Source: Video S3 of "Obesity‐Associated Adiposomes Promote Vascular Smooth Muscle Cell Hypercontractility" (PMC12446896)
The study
The authors ask whether vesicles released by fat tissue (adiposomes) from lean or obese donors affect small arteries and their vascular smooth muscle cells (VSMCs), using pressure myography and live imaging of calcium, membrane potential and reactive oxygen species.

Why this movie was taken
It is part of the calcium comparison of native VSMCs, freshly dissociated from arterioles in visceral fat of lean and obese people. This cell is from an obese person (label: vSMC-Obese-TG). It was pretreated with thapsigargin (TG, 2 µM in the caption, 1 µM in the methods), which blocks the SERCA pump and so empties the endoplasmic reticulum calcium store. Acetylcholine (ACh, 5 µM) is then added; the figure legend gives about 15 s of baseline first, but no addition is marked in the end frames. Fluo-4 AM reports intracellular calcium (brighter when higher). Left: grayscale; right: apparently the same recording in pseudocolour (colour scale not given). Confocal, 40x water objective, 2 frames/s; printed clock 00:01 to 01:40 (min:s). No scale bar.

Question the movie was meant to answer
With the internal store depleted, what does calcium do in this cell before and after ACh, when, and where?

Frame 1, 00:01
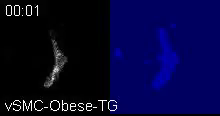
This is a single smooth muscle cell from the wall of a small artery in the visceral fat of an obese person, now free of its neighbours and of the endothelium. Such cells normally keep cytosolic calcium low by pumping it out through the plasma membrane and, via SERCA, into the endoplasmic reticulum. Calcium rises when channels open in the plasma membrane or when IP3 and ryanodine receptors release the store, and calmodulin then drives myosin-based contraction. In an intact artery ACh usually relaxes the muscle through the endothelium; acting directly on a muscle cell, it can engage muscarinic receptors, make IP3 and release stored calcium. With SERCA blocked by thapsigargin and the store presumably drained, the test is whether ACh can still raise calcium, which would point to entry from outside or to incomplete depletion. Incomplete depletion is a real possibility: in freshly isolated smooth muscle, blocking SERCA has been reported to leave stored calcium almost unchanged for several minutes (PMC9275787).

The cell starts at a resting level that this movie cannot put a number on. The map is flat along the whole cell although raw Fluo-4 is grainy, so the map is probably scaled to the starting brightness and shows only change from here on. The cell is elongated, bent at a thicker middle that probably holds the nucleus, and not balled up in contraction. The grainy, brighter stretch in one arm may reflect dye loading, compartments or cell thickness as much as calcium, because Fluo-4 is not ratiometric.

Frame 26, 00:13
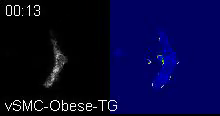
The muscle cell holds a steady resting calcium level through these first 13 s, before the planned ACh addition at about 15 s. Whole-cell Fluo-4 brightness stays within a few percent, with no sustained rise or travelling wave, and the cell neither shortens nor changes its bend, so nothing suggests contraction. With SERCA blocked, plasma-membrane pumps and exchangers are probably balancing calcium leaking in, including any store-operated entry that emptying the store has switched on.

Small high-value specks recur at the inner edge of the bend, but others line the cell's outline and some lie outside it, with no matching flashes in the raw fluorescence. They are therefore weak evidence for calcium sparks or local entry, and probably come from dividing by a dim baseline at the edges. The rounded, darker-centred area at the bend fits the nucleus.

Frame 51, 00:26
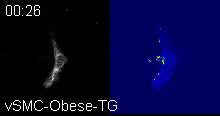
The muscle cell keeps its calcium essentially unchanged through 26 s, about 11 s past the planned ACh addition. Fluo-4 brightness shows no sustained rise along either arm or around the probable nucleus, and no wave spreads from one end. The cell also keeps its length and bend, so there is no sign of contraction.

This silence cannot yet be put down to an empty store. In other smooth muscle cells, the IP3 made after muscarinic activation typically discharges a filled store within seconds of the agonist arriving. However, the same study's obese cell without thapsigargin (Video S2) shows only a small, brief flicker at this point on its clock and begins its large rise at about 41 s, so ACh may simply not have reached the cell yet. Few working muscarinic receptors would also give silence.

The high-value specks still flicker at the inner bend and beyond the cell, without matching flashes in the raw fluorescence, which supports the earlier view that they are not calcium sparks.

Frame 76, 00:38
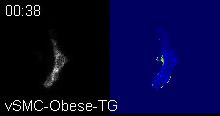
The muscle cell still shows no calcium rise at 38 s, about 23 s past the planned ACh addition. Fluo-4 brightness stays within a few percent of its start around the probable nucleus and in the thicker arm. The thin arm dims by some 15% over the last 8 s, mostly toward its tip; as the rest holds steady, a slight tilt out of focus is likelier than a local fall in calcium. No wave forms, and the cell neither shortens nor straightens.

The longer silence does not yet argue against store release or against slower entry through receptor-operated channels. The study's untreated obese cell (Video S2) is just as quiet at this point on its clock, so the wait may be set by when ACh arrives. If thapsigargin had already opened store-operated channels, ACh might add little through that route, but the movie cannot show whether those channels are open.

High-value specks continue to outline parts of the cell, especially its thicker arm. Calcium entering just under the membrane could produce a rim, but these specks shift from frame to frame, do not spread inward and have no matching rise in the raw fluorescence. Noise at a dim edge is the likelier cause.

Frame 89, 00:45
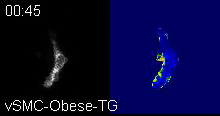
The muscle cell now starts a genuine calcium rise, about 27 to 30 s after the planned ACh addition. Raw Fluo-4 begins to climb in the thicker arm at about 42 s, the bend follows within about a second, and by 45 s the whole cell is roughly 20 to 25% brighter, the thin arm included once its earlier dimming is allowed for. The edges have not moved, so a sideways shift of the cell does not explain it.

The ratio map shows this first as a rim along the inner side of the bend and thicker arm, partly beyond the cell body. There the baseline is dim, so a given gain gives a much larger ratio, and the rim should not be taken as calcium entering under the membrane. Entry through store-operated or receptor-operated channels, or release from an incompletely emptied store, could each begin such a rise.

The slight lead of the thicker arm might mark where the signal starts. The recording is smoothed over about 2 s, however, so neither a fast wave nor a membrane-to-interior sequence can be resolved. There is no shortening.

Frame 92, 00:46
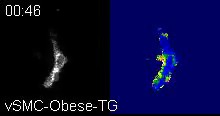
The muscle cell's calcium now rises everywhere at once, about 31 s after the planned ACh addition. Between 45 and 46 s raw Fluo-4 goes from roughly 20% to nearly 50% above its starting level, by about the same proportion in the thicker arm, around the nucleus and in the nuclear area itself; the thin arm follows slightly behind. Half of the rise is reached near 44.5 s almost everywhere, and the outline stays put, so neither displacement nor an edge-first spread accounts for it.

The untreated obese cell (Video S2) reaches its half-rise at about 42.5 s on its own clock. If both recordings follow the same protocol, this is probably when ACh acts, which would make the delay one of delivery rather than of slow signalling. No addition is marked, so this remains an inference.

A near-synchronous rise could come from calcium entry over the whole membrane or from release by a store that thapsigargin has not fully emptied. With roughly 2 s of smoothing, the movie cannot separate them. The cell has not shortened.

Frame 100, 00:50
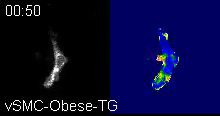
The muscle cell has reached a calcium plateau, about 35 s after the planned ACh addition. From about 47 s raw Fluo-4 holds near 50% above baseline around the bend, in the nuclear area and in the thicker arm, while the thin arm is still catching up, at about 40% by 50 s. A flat plateau means that whatever supplies calcium is now matched by removal; with SERCA blocked, plasma-membrane pumps and exchangers probably do most of that.

The patchiness in the ratio map is not good evidence for separate calcium sites. A rise of about half lies where the map changes band, so small noise moves parts of the cell from one band to the next. The strongest patch, at the inner bend, lies outside the bright cell body on a very dim baseline.

One regional difference may be real: a dim, rounded lobe on the outer side of the thicker arm, faintly present from the start, has gained about 80%. More local calcium or a small gain in thickness there would both do this. The sustained level suggests continuing entry, or slow release, more than a brief emptying of a full store. The cell has not shortened.

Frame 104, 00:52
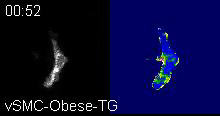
The muscle cell's calcium does not ease over these 2 s; it holds its plateau about 37 s after the planned ACh addition. Raw Fluo-4 stays about 52% above baseline, and the thin arm has now reached the same proportion as the bend, thicker arm and nuclear area. The fading peaks and shifting bands in the ratio map have no counterpart in the raw signal.

The thin arm catching up fits calcium or its source evening out along the cell, although a small return to focus after its earlier dimming could contribute. Equal proportions throughout argue against isolated patches of entry as the main pattern by now.

The nuclear area is still darker than the cytoplasm beside it, at a little under 60% of its brightness, as at baseline. Its dye has therefore risen in step, as expected if calcium passes freely between cytosol and nucleus, though light from above and below the nucleus also contributes. No wave or clear shortening appears.

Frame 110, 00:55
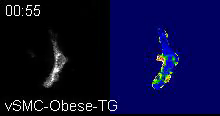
The muscle cell's calcium plateau continues unchanged, about 40 s after the planned ACh addition. From 52 to 55 s raw Fluo-4 remains about 51% above baseline along both arms and through the bend, so supply and removal of calcium still balance. With SERCA blocked, the removal probably falls to plasma-membrane pumps and exchangers.

The sites that seem to dip and rebuild in the ratio map, at the inner bend and on the outer side of the thicker arm, do not mark bursts of entry. The inner-bend signal comes from faint haze just outside the cell. The outer-side patch lies over the dim lobe, which stays about 80% above its own baseline.

The nuclear area is slightly brighter than before but within its flicker, so the movie shows no separate nuclear calcium event. A faint fragment beside the cell drifts away from it, a sign of gentle flow, but the cell's own edges stay in place. No wave or clear shortening appears.

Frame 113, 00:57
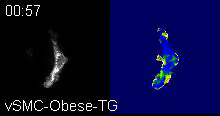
The muscle cell still holds its calcium plateau about 42 s after the planned ACh addition. Over these 1.5 s raw Fluo-4 stays about half above baseline in the thin arm, bend, nuclear area and thicker arm alike. The sites that brighten and fade in the ratio map therefore do not show independent calcium sources; they lie mostly where the cell is dim, at the thin arm's tip, the inner bend and the end rim.

Some 12 s of nearly constant calcium is more than a quick discharge of stored calcium would usually give. Continuing entry balanced by plasma-membrane extrusion would explain it most simply. Without SERCA, slow clearance could also stretch a release from leftover store.

The dim lobe on the outer side of the thicker arm creeps up to about 90% above its own baseline, outpacing the adjacent cell. As the rest of the cell is flat, a gradual thickening or bulging of that lobe is likelier than a local rise in calcium. The cell does not clearly shorten.

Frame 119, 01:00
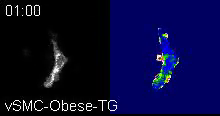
The muscle cell's calcium remains on its plateau about 45 s after the planned ACh addition, with raw Fluo-4 about 52% above baseline and no part of the cell body breaking away from the rest. Supply and removal of calcium have now balanced for some 14 s.

The compact patch that strengthens beyond the inner bend from about 58 s is not part of this balance. Its raw signal is only a few percent of the cell's brightness, and it was already creeping up during the quiet first 40 s, before the cell's calcium rose. It may be an out-of-focus haze or a small process moving into view, exaggerated by its dim baseline.

The lobe on the outer side of the thicker arm has roughly doubled from its own baseline and its outline is edging outward, which fits slow bulging more than a hot spot of calcium. Despite the raised calcium the cell does not clearly shorten, so the rise may be too small, or the cell too firmly attached or damaged by isolation, to contract visibly.

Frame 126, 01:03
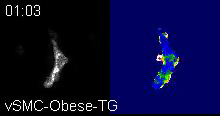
The muscle cell's calcium is neither spreading nor redistributing: about 48 s after the planned ACh addition the plateau is still flat, with raw Fluo-4 about 52% above baseline in both arms and at the bend. The nuclear area gains a few percent and its dark centre is slightly less distinct, but that is within its flicker, so it is weak evidence for calcium building up in the nucleus.

In the ratio map, signal seems to leave the inner side of the thicker arm and gain on the outer side. The raw brightness of the arm as a whole hardly changes, so this is better read as noise around a band change, plus a very small outward movement of the lobe and the outer bend. Local entry and extrusion need not be invoked.

The patch beyond the inner bend dips and returns with almost no raw signal behind it. The lasting plateau still points to a sustained supply of calcium, balanced by plasma-membrane extrusion. No wave or clear shortening appears.

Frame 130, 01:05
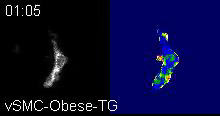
The muscle cell keeps its calcium on the plateau about 50 s after the planned ACh addition. Raw Fluo-4 is still about 52% above baseline over the cell body, and the thicker arm, bend and nuclear area all sit at 55 to 60%. The thin arm sags to about 35 to 40%, mostly toward its tip; it has drifted in this way before, so slight tilt out of focus is likelier than calcium falling there alone.

The two sides of the thicker arm look raised together in the ratio map, as they have been in the raw signal throughout the plateau. This is what even calcium in the cytosol would give, rather than two separate sites of entry.

The patch beyond the inner bend loses its highest values without any change in the adjacent cell body, so it does not feed calcium inward. A thin rim along the outer bend follows a very slight outward movement of that edge and need not mean calcium under the membrane. No wave or clear shortening appears.

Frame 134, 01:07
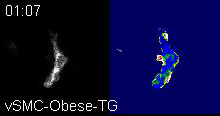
The muscle cell's calcium is still on its plateau at 67 s, about 52 s after the planned ACh addition; it is not withdrawing to the edges. Raw Fluo-4 remains about half above baseline throughout the cell body, the thin arm having recovered. The thinning bands in the ratio map are again small changes around a band limit. At about 21 s the plateau is long for a single store discharge, and a balance of continuing entry and plasma-membrane extrusion remains the simplest reading.

The outer-side strip of the thicker arm lies over the dim, rounded lobe. This lobe has been visible since early in the recording, but it has brightened more than the rest of the cell and its outline lies slightly further out, so slow bulging or a focus change probably accounts for much of the strip.

A faint fragment drifting outside the cell also gives high values beside it, showing that the map can turn movement of a dim object into apparent calcium. No wave or clear shortening appears.

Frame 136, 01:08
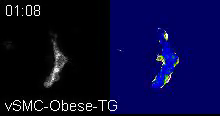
The muscle cell's calcium now starts to fall everywhere together, about 53 s after the planned ACh addition. After 67 s raw Fluo-4 drops within about 1 s from some 52% to 38% above baseline, so roughly a quarter of the rise is lost. The thin arm, bend, nuclear area and thicker arm dim in about the same proportion, with no wave of decline. In the ratio map the interior appears to return to rest only because it slips below a band limit.

The loss of a supply of calcium, with plasma-membrane pumps and exchangers continuing, would give such a fall once SERCA is blocked. Ion channels closing across the membrane could act this synchronously. A drop in illumination or detector gain is unlikely, because the faint fragment drifting beside the cell keeps its brightness, and the cell's edges stay in place, which counts against a large focus change.

The outer-side strip over the dim lobe persists, as expected if it marks a displaced or bulging edge rather than continuing entry. The cell does not clearly shorten.

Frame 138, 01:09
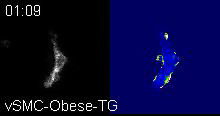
The muscle cell completes a fast, whole-cell fall in calcium about 54 s after the planned ACh addition. Within about 2 s raw Fluo-4 has gone from roughly 52% to about 20% above its starting level, clearing some 60% of the rise, in both arms, the bend and the nuclear area alike. The thin arm had risen as much as the rest, so its dimming belongs to the same fall and needs no separate explanation.

With SERCA blocked, this speed implies that plasma-membrane pumps and exchangers can clear cytosolic calcium quickly once the supply stops, perhaps helped by mitochondria. Bleaching could not act so abruptly. The smoothing in the recording means that the true fall may have been faster still.

Calcium appears not to return fully to rest: a fifth more fluorescence remains. The persisting strip over the thicker arm's dim lobe and the small patch at the thin arm's tip are dim places where slight displacement is exaggerated, so they are poor evidence for remaining entry. No wave or clear shortening appears.

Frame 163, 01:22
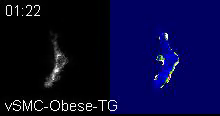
The muscle cell's calcium does not rise again by 82 s, about 67 s after the planned ACh addition, but neither is it quite back at rest. Raw Fluo-4 drifts down slowly from about 20% to about 14% above baseline, a tail much slower than the fall just before. A small residual leak or store-operated entry, nearly balanced by plasma-membrane extrusion, would fit; a small change in focus or shape could also leave a constant excess.

The remaining change in the ratio map is at the margins. High values along the outer bend lengthen and by 82 s join the thicker arm's strip in a nearly continuous, thin rim. Entry under the membrane might make a rim, but this one lies mainly on one side, does not spread inward and has no raw surge. The outer bend has begun to move slightly outward, and the thin arm's tip has shifted the same way, so displacement or mild swelling is likelier.

The patch beyond the inner bend refills by 71 s, holds, then dims at 82 s without feeding the cell body. No wave or clear shortening appears.

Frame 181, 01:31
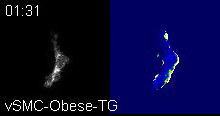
The muscle cell's residual calcium signal keeps easing, from about 14% to 10% above baseline, about 76 s after the planned ACh addition, while its bend changes shape. The outer edge of the bend moves outward by roughly 2% of the cell's length in these 9 s, the largest shift so far, and the inner edge moves slightly the same way. The rim around the outer bend thickens to top values as the patch beyond the inner bend fades after about 86 s.

Loss on the inner side with gain on the outer side is what an outward shift or bulge would give, so this strengthens displacement over calcium entry as the source of the rim. The outer edge moves more than the inner, so the bend also widens a little; mild swelling, a relaxing cortex or a slow roll of the cell could do that.

Moderate signal extends slightly inward along the thicker arm's outer side, where the dim lobe lies further out than before. Modest local entry remains possible there. The thin arm dims back to its starting level. No store-release wave or clear shortening appears.

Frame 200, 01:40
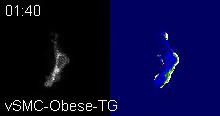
The muscle cell ends the recording with calcium close to its starting level, raw Fluo-4 being about 7% above baseline about 85 s after the planned ACh addition, and only its shape still changes. The outer rim persists with the displaced edge of the bend. From about 99 s moderate signal broadens inward along the thicker arm, over the dim lobe. Modest entry under the membrane could do this, but the lobe lies further out than early in the recording, so a small shape or focus change remains likelier. The thin arm is now dimmer than at the start, probably from focus, displacement or some bleaching.

Over the whole movie the cell shows one clear calcium event: a nearly synchronous rise of about 50% from 42 to 46 s, a plateau of some 20 s, a fast fall at 67 to 69 s and a slow tail. It therefore can raise calcium with SERCA blocked. The study's untreated obese cell (Video S2) rises about 2.5-fold at almost the same clock time and stays high, which would fit the store normally adding to the size and persistence of the response. With one cell of each kind and no marked addition, the movie cannot prove that ACh caused the rise or that the store limited it.

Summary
A vascular smooth muscle cell keeps cytosolic calcium low by extruding it across the plasma membrane and pumping it into the endoplasmic reticulum through SERCA. Muscarinic receptors, where present, can release that store through IP3. Here thapsigargin blocks SERCA, so the store has presumably leaked down, leaving mainly entry and extrusion to set calcium.

The cell held steady Fluo-4 signal from 1 to about 41 s, including some 25 s after the planned ACh addition. Calcium then rose across the whole cell between about 42 and 46 s, with the thicker arm leading by a second or less, to about 50% above baseline in raw fluorescence, the nuclear area included. It held a flat plateau to 67 s, fell to about 20% above baseline by 69 s in all parts together, and eased to about 7% by 100 s. The patches and rims in the ratio map mostly reflect dim edges and a band limit near this level. Late in the movie the bend's outer edge moved outward by about 4% of the cell's length and the bend widened slightly, which explains most of the final rim. The cell never clearly shortened.

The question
Partly answered. Before the planned addition, calcium is steady (1 to 13 s). Afterwards it stays quiet at 26 and 38 s, rises throughout the cell at 45 to 46 s, holds a plateau through 50 to 67 s, and falls together at 68 to 69 s. So with SERCA blocked this cell still makes a delayed, whole-cell calcium transient of about 23 s. The untreated obese cell (Video S2) rises at nearly the same clock time (half-rise 42.5 s against 44.5 s here), which suggests that the delay is when ACh acts rather than a sign of store depletion. Its rise is larger (about 2.5-fold) and still high at its end at 93 s. This fits a store contribution that thapsigargin removes, but it is one cell against one cell, and no addition is marked. The rim at 100 s is poor evidence for calcium, because the edge itself has moved.

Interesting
1. A whole-cell rise survives SERCA block and ends abruptly. It could be store-operated or receptor-operated entry, or residual release: in freshly isolated smooth muscle, SERCA block can leave the store filled for minutes (PMC9275787). Confidence: fairly high that Fluo-4 signal rose throughout the cell and, because a drifting fragment beside it did not dim with it, that the fall is not a gain change; low on source. Test: calcium-free bath, an Orai or TRPC blocker, a marked vehicle addition, and a caffeine challenge to check depletion.

2. The outer bend protrudes, mostly after about 80 s, and a dim, rounded lobe beside the thicker arm, faint from the start, brightens more than the cell during the rise and edges outward, without shortening. This could be mild swelling, blebbing or cortical weakening, perhaps following the calcium rise, or a slow roll or focus drift. Confidence: moderate for the shape change, low for cause. Test: z-stacks with a membrane dye and a calcium-insensitive volume dye, with and without thapsigargin.

3. The probable nucleus stays at a little under 60% of the brightness of the grainy cytoplasm beside it, yet rises by the same proportion at the same time. Cytosolic Fluo-4 usually enters nuclei, so some dye may sit in organelles such as mitochondria, which would blunt or distort the cytosolic readout. Confidence: low to moderate. Test: a nuclear stain and mitochondrial marker, then gentle digitonin permeabilisation to see which dye remains.

